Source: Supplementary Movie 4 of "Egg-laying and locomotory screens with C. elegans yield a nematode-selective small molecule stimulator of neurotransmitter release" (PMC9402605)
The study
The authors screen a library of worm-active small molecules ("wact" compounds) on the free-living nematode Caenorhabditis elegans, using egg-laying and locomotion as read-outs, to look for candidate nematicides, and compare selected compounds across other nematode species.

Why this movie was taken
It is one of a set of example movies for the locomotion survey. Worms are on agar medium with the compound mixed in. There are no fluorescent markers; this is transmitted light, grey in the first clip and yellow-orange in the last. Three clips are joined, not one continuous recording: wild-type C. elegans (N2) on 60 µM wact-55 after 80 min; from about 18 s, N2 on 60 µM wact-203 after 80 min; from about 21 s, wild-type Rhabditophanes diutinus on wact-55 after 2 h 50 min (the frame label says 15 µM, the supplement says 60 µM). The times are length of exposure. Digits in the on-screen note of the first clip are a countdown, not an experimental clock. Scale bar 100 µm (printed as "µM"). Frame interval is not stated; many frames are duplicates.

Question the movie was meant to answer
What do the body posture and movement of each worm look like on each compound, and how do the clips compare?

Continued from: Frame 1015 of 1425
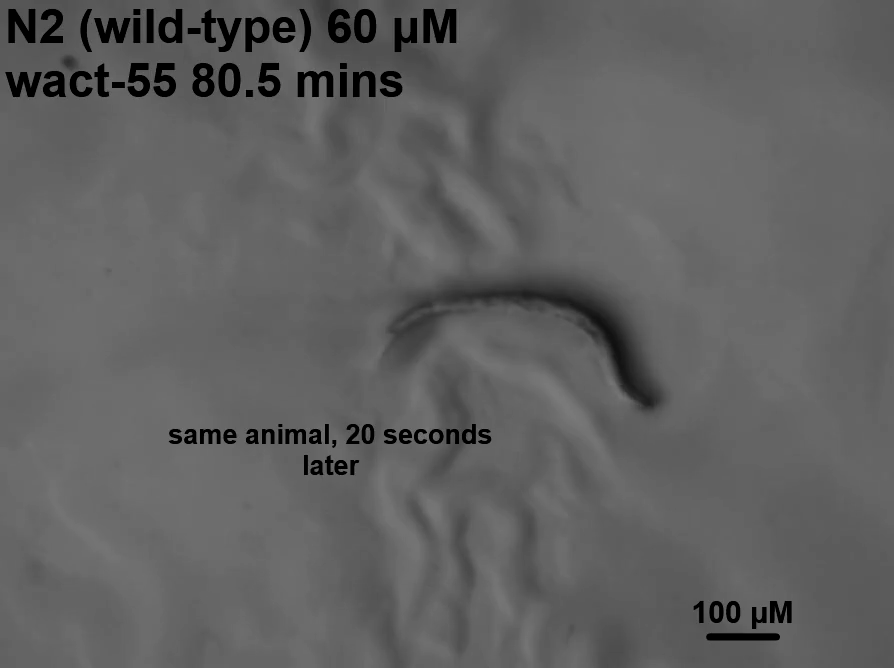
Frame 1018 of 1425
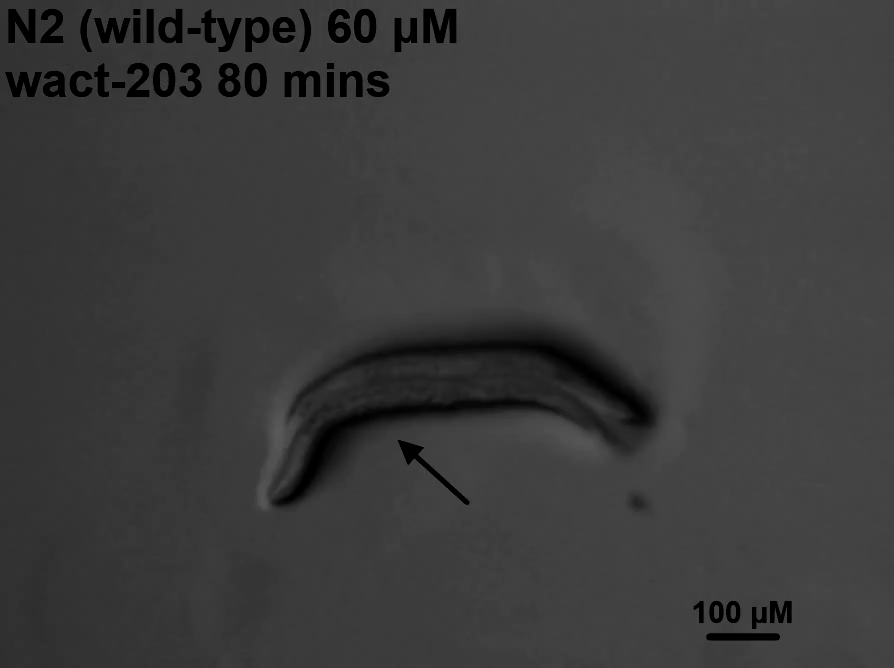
The movie has moved to another animal, an N2 worm after 80 min on wact-203, so the change in size and shape is a cut and not a response. Its muscles hold both ends bent toward the same side of an almost straight midbody: one end turns sharply, the other slopes more gently. This resembles the paired end-bending seen on wact-55, and could again come from one-sided excitation without timely alternation, but so far there is no movement to tell a sustained contraction from a pause.

By the scale bar this worm is roughly 650 µm long and perhaps 80-90 µm wide, which is stout for *C. elegans*; crawling N2 on solvent alone in a companion movie measure about 950 µm by 75 µm. Strong contraction in all four quadrants would shorten and thicken the body this way, though age, out-of-plane ends, dark edge shading or differing scale calibration could exaggerate it. It is also probably older than the first worm, which limits the comparison. The arrow marks the concave midbody edge, where no clear abnormality shows yet. The first clip ended with bouts of partial rolling but without a clear full turn in the frames examined.

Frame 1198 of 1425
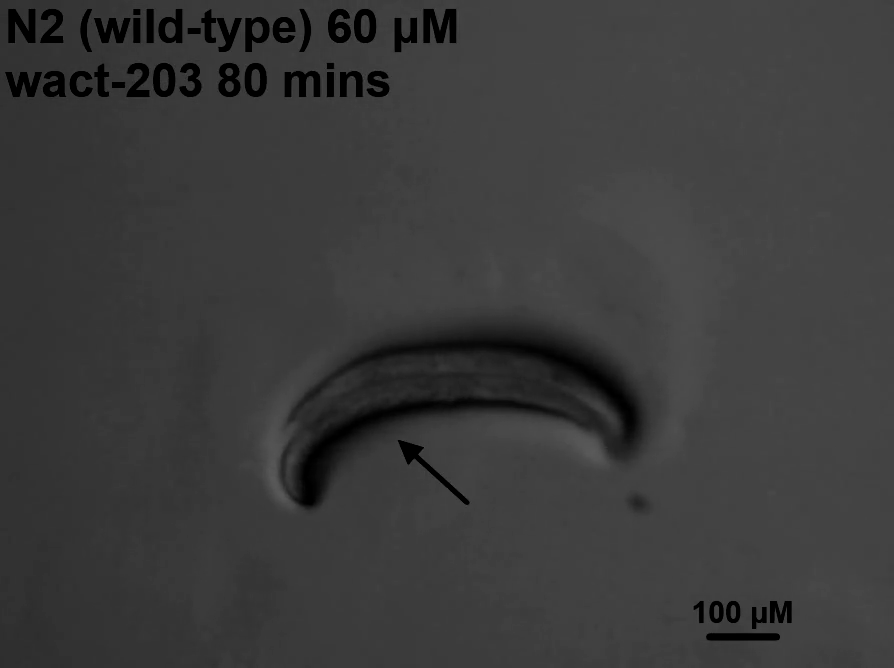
The muscles at both ends of this wact-203 worm alternate sides, so the paired end-bending noted at the cut was not a fixed contracture. The more mobile end, probably the head, unbends from its sharp turn, hooks briefly outward, then slowly straightens in line with the trunk. It finally curls back to the concave side. The opposite end makes a smaller outward turn at about the same time as the first hook, and it too curls inward at the close, leaving the worm in a C.

The midbody changes only from nearly straight to a gentle arch. No bend travels along it, and the worm gains no ground. As on wact-55, opposite ends acting together suggest shared drive on one side rather than a relayed wave, though tilting ends could contribute.

The worm stays stout and about the same length as its ends relax and bend, which fits persistent tone in all four muscle quadrants, or simply its build. The pale line along the midbody, perhaps gut, keeps its position. The texture on its concave side changes briefly while the mobile end is straight, then largely returns, so the trunk may tilt slightly but does not roll as far as the wact-55 worm's did.

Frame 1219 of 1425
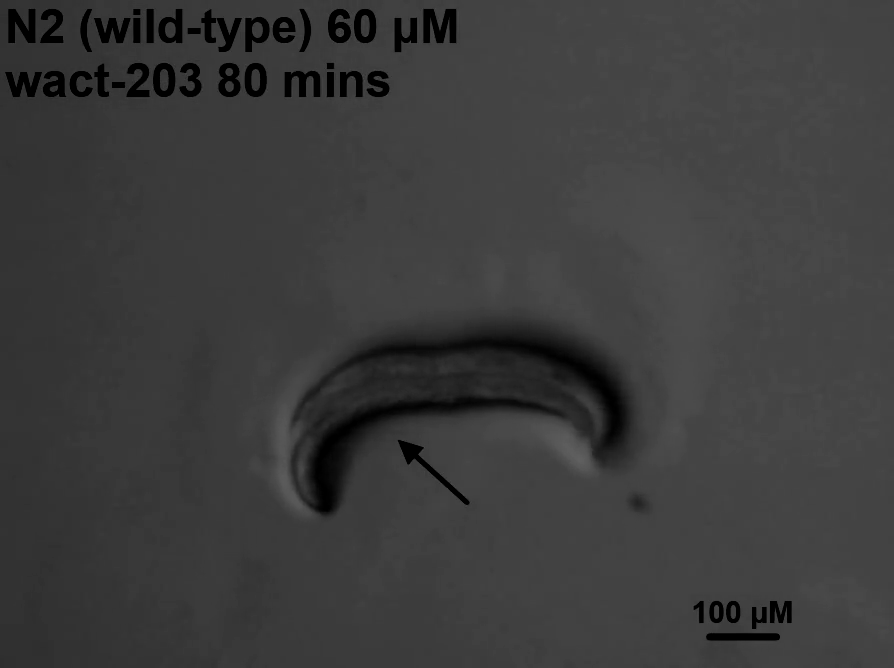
The muscles on the concave side keep pulling both ends of this wact-203 worm inward, tightening the C reached at the last note. The tips draw closer together mainly in the first half of the interval, then creep and nearly hold. Because both ends curl in the same short period, with no bend passing between them, this again fits shared excitation of one side better than a wave relayed from the head.

The midbody does not deepen with them. Its gentle arch flattens, and the convex edge develops a slight dip by the end. The trunk muscle opposite the curl may be contracting locally, or the pressurised, stiff cuticle may be yielding between two strongly bent ends; the frames cannot separate these. A similar flattened midbody accompanied end-bending on wact-55, so the two compounds share this posture here.

The pale midbody line stays in place, so no roll is evident, and the worm makes no headway.

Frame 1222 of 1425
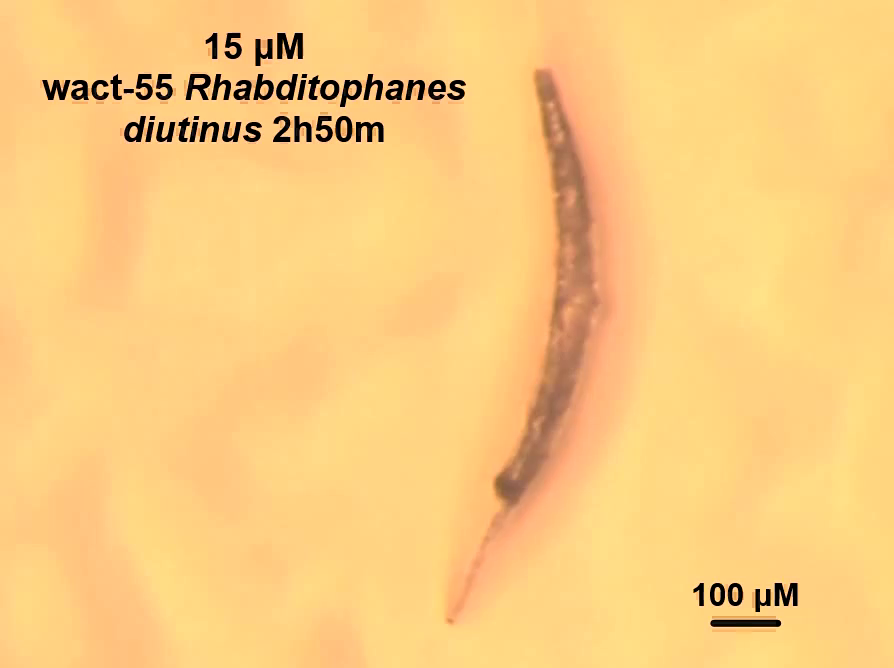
The movie has cut to another species, so this change in body form is not a response. A *Rhabditophanes diutinus* worm, after 2 h 50 min on wact-55, holds a single shallow arch along its whole body, without alternating bends. The arch resembles the first N2 worm's resting posture, but this still view cannot separate paralysis, steady muscle tone and a pause. The wact-203 clip ended in its C, with no clear travelling bend or roll in the frames examined.

The body is roughly 630 µm long by the scale bar. It then narrows abruptly, at a dark swelling, to a thread of nearly 200 µm. The thread may be the tail, but could be empty or shed cuticle or attached material. A small bump on the convex midbody edge is probably the vulva; if so, this is an adult lying on its flank and arched dorsally.

Species, exposure time and possibly dose all differ (label 15 µM, supplement 60 µM), so differences from N2 cannot be assigned to species sensitivity.

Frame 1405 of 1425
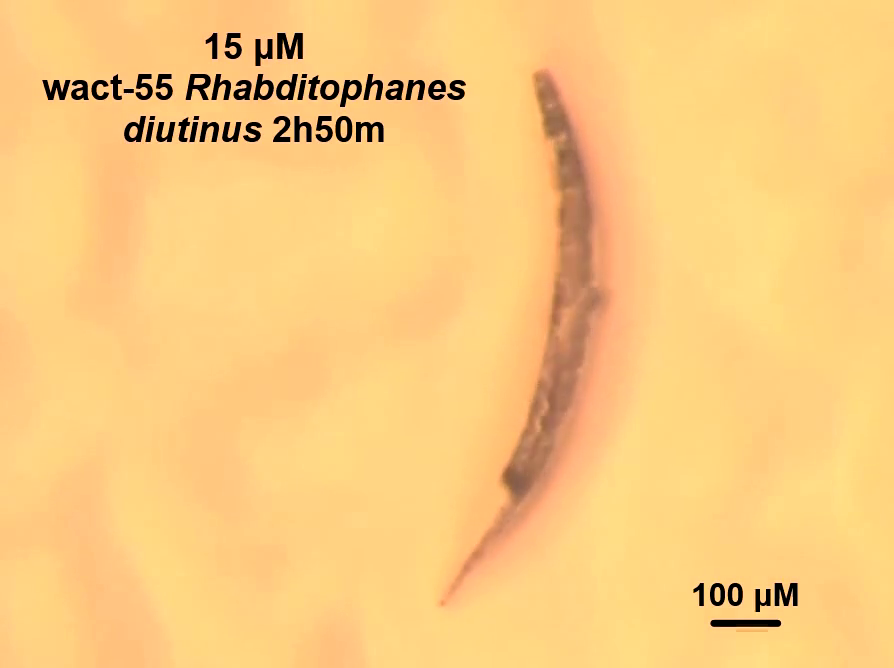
This *R. diutinus* worm is not fully paralysed: its trunk rolls about half a turn on its long axis and back, while the arch stays where it was. At first only the rear appendage swings and broadens, and it runs smoothly into the body, so it is more likely a living tail than the shed cuticle suggested earlier. The dark swelling may then mark the end of the gut.

Later, the probable vulval bump leaves the convex edge, a dark band crosses the body at its level, and a clear strip opens along the concave side. The bump then comes into profile on the concave edge, opposite its starting place. Within a few frames the trunk returns through the band view it had passed on the way out, and the bump is back on the convex edge. Because the intermediate view recurs in reverse order, this fits a roll out and back better than one full turn. A surface landmark crossing an almost unchanged outline is stronger evidence for a roll than granules alone.

The same arch is therefore a dorsal bend at first, briefly a ventral bend, then dorsal again. If muscle holds it, contraction must pass around the quadrants as the body turns, though the agar may hold the shape passively. No travelling bend or headway appears.

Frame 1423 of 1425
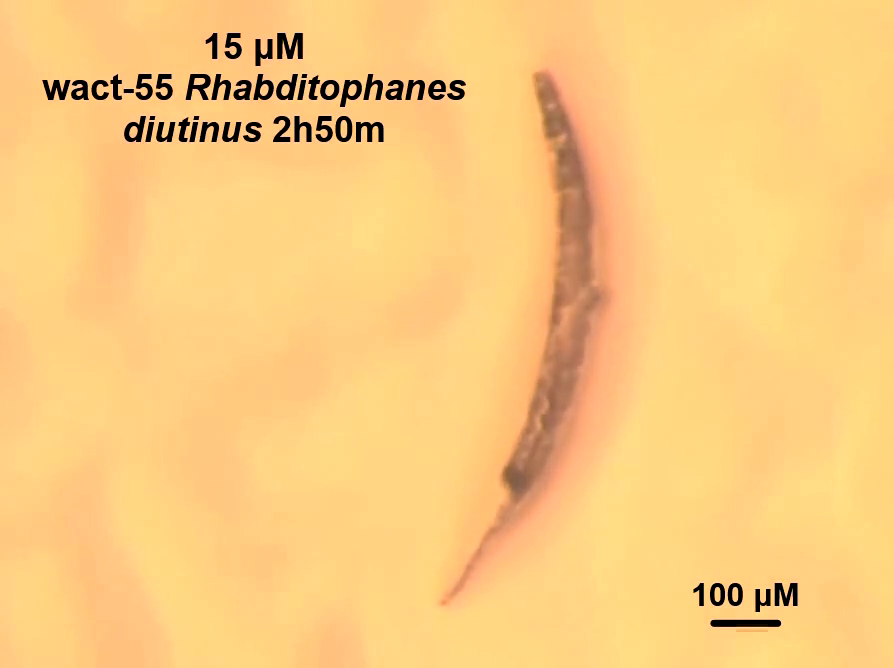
The *R. diutinus* trunk has stopped turning and rests with the probable vulval bump back on the convex edge, while its arch holds. The bump, the pale internal line and the dark swelling at the rear keep their places, so the roll came in a bout and did not continue steadily.

Only the rear appendage changes: it narrows gradually and gains a slight kink near its base, while its tip barely moves. Weak tail muscle activity or a small turn that presents a thinner profile could do this, as could passive recoil after the trunk's roll.

The clip ends without a travelling bend or headway. The two wact-55 animals share abrupt rolling within a persistent arch, but the N2 worm also bends its head and tail strongly, whereas this worm's ends move little apart from the tail. The wact-203 worm bends its ends and at most tilts. Those contrasts could reflect different muscle drive, but exposure, possibly dose, and single animals prevent attributing them to species or compound.

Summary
Nematodes crawl when motor neurons alternate contraction of opposing body-wall muscles and pass each bend along a pressurised body. Here that sequence broke down without complete paralysis. Times are approximate playback times.

N2 on wact-55 (0–18 s) bent its head to both sides around a shallow trunk arch, and its trunk rolled in abrupt bouts. Its granules spread and settled into a new view at 3–5 s (frames 184–265), returned to the opening view at about 7 s (415–427), then changed again (445–451) before both ends curled the same way (511). After the 20 s gap, the worm was still in place. A bend moved back about a third of the body and stalled (520–700), a counter-bend died out (853), and the ends bent together again (1015), with brief rolls at 547–565 and 910–919.

N2 on wact-203 (18–21 s) was stout; its ends swung outward, then curled into a C (1018–1219).

*R. diutinus* on wact-55 (from 21 s) held one arch while its trunk rolled about half a turn and back, then stopped (1357–1423). No worm gained ground.

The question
The movie answers this partly. It shows posture clearly: on wact-55, N2 keeps a shallow arch with head bends (frames 1, 424, 700); on wact-203, a stouter N2 curls both ends into a C (1198, 1219); *R. diutinus* keeps an even arch (1222, 1423). All fail to crawl, whereas N2 on solvent alone crawl with S-shaped waves in a companion movie. The supplement files these clips as shaking, which fits abrupt movements separated by holds.

Rotation is clearest in *R. diutinus*, whose probable vulval bump moves from the convex to the concave edge and back (1357–1405). In N2 on wact-55, recurring granule views support partial rocking back and forth (184–451); a full turn is not proven. On wact-203, only a slight tilt is possible (1150–1165).

One animal per condition, and differing exposure, possibly dose and apparently age, prevent attributing the differences to compound or species.

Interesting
1. The head and tail of N2 curl together while the midbody bends little or flattens, on both compounds (frames 511, 1015, 1219). Shared one-sided drive could replace a relayed wave, or the ends may tilt out of plane. I am moderately sure of the posture, much less of the cause. Calcium imaging of dorsal and ventral muscle, with solvent controls, would test it.

2. On wact-55, a bend passes about a third of the way back and stalls (700). Weak motor-neuron coupling, weak muscle output, or opposing muscles contracting together could stop it. I am fairly sure of the stall, unsure of the cause. Optogenetic stimulation of trunk muscle would test whether it can still contract.

3. Both wact-55 animals roll without losing their arch (427, 451, 1393). In *R. diutinus* this turns a dorsal bend briefly into a ventral one. Contraction may pass around the muscle quadrants, or the agar may hold the shape. I am confident of the *R. diutinus* roll and fairly sure of the N2 rocking, but not of what drives either. Filming a cuticle mark from two angles, on agar and in liquid, would separate these.

